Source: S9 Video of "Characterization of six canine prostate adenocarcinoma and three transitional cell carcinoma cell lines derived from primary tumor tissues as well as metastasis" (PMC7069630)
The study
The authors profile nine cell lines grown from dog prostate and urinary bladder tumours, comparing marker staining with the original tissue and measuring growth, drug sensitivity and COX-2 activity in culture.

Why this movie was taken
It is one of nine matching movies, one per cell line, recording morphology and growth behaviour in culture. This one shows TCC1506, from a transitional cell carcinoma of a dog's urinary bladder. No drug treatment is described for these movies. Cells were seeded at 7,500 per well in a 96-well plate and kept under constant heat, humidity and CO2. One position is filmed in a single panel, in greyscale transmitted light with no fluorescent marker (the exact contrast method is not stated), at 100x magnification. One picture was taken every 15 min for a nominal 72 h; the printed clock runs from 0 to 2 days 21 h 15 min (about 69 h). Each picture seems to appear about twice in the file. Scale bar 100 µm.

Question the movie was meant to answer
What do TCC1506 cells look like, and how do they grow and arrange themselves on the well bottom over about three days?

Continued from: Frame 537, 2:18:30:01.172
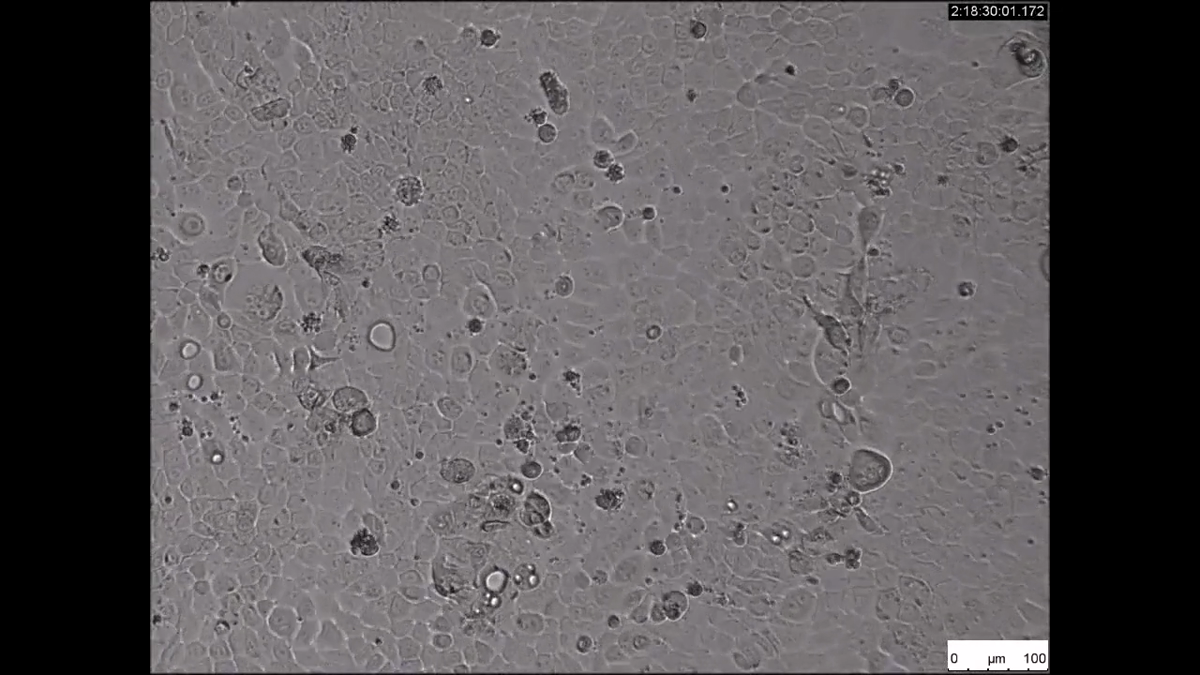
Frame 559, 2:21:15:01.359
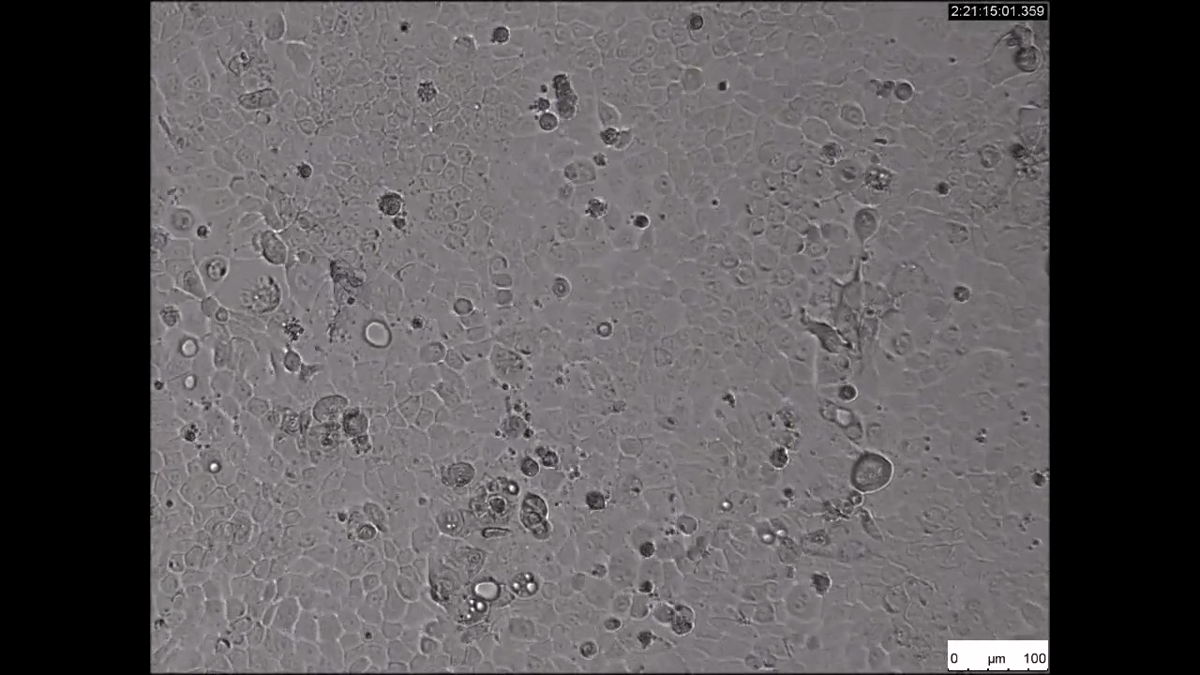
TCC1506 cells are still dividing at 69 h, so neither crowding nor the accumulating deaths have stopped the cycle. Right of the large clear vacuole, two cells round up side by side by 67.75 h, with a smaller round cell just below them. By 68.25 h they have become a chain of about four smaller touching bodies, and most have flattened into the sheet by 69.25 h. The rise in number and fall in size support two nearly synchronous mitoses, perhaps in sister cells.

The dark apoptotic heap below the oval group is gone by 67 h, leaving a pale cell bordering a round body. Such abrupt loss fits detachment and weakens death by engulfment, though the round body could be internalised. One oval-group lobe turns ragged, with small bodies beside it by 68.75 h, so it is probably dying. The contracted dome stays round without dividing, and the large vacuole persists.

After three days, this line forms a closed, largely polygonal layer, but one with continuing turnover and uneven cells.

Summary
TCC1506 cells turned a sparse, uneven seeding into a closed epithelial-like layer by spreading, dividing and migrating loosely together. At 0 h they were a mix of round, flat and spindle-shaped cells. Divisions were visible by 3 h: cells rounded, split and respread, presumably through reversible changes in adhesion and cortical actomyosin tension. Loose islands formed by 9.75 h, when cells occupied roughly half the field, and were merging by 18.5 h, at roughly three quarters; the open ground was nearly filled by 27.25 h. Neighbours could still slide past one another, so contacts were probably weak or changeable. From about 30 h, crowded cells met along sharper polygonal borders, while some groups switched between compact and spread forms. Division continued at high density, with local, nearly synchronous bursts near 44, 46, 51 and 68 h. Probable apoptosis, seen as grape-like blebbing and fragmentation, was suspected in isolated spots by 35 h or earlier and conspicuous from about 51 h. Debris accumulated, yet the layer stayed closed at 69 h.

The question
The movie answers this clearly for appearance and arrangement, but only partly for growth. The cells are mainly flat and polygonal when crowded, with spindle, round and vacuolated minorities. They grow as loose islands (0 and 9.75 h) that merge into a nearly continuous layer (27.25 h), then a dense, largely polygonal sheet with compact clumps and dying cells (45.5, 54.25 and 69.25 h). This mixed behaviour fits later work that calls TCC1506 intermediate between cobblestone-like and highly mobile lines, with low cytokeratin 8 and 18 and high invasiveness [PMC8812184]. Growth rate cannot be read off directly: cells enter and leave the field, the sheet itself moves, and death offsets division. Junctions are inferred from shape, and one position may not represent the well.

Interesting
1. Vacuoles are dynamic. A pair lasted more than a day before its swollen outlines were lost in steps between 47.75 and 49.25 h, and other clear compartments persisted, one whose interior swelled from about 19 to 26 µm by 56.25 h. Fluid transport or fusion could explain this. The change is certain, the mechanism is not. Fluid-phase dextran, uroplakin staining and electron microscopy would help.

2. Division persists in the closed layer beside rising death. Weak contact inhibition is plausible, with death from crowding or depleted medium. I am confident of the divisions, fairly confident of apoptosis, and unsure of its cause. EdU, YAP localisation and a caspase-3/7 dye, with and without medium renewal, would test this.

3. Some groups compact for hours and then respread: the oval group flattened by 37.75 h and recompacted by 45.5 h. Contractility outcompeting substrate adhesion could explain this. The reversal is well supported, the cause speculative. ROCK or myosin inhibition with E-cadherin and paxillin imaging would test it.

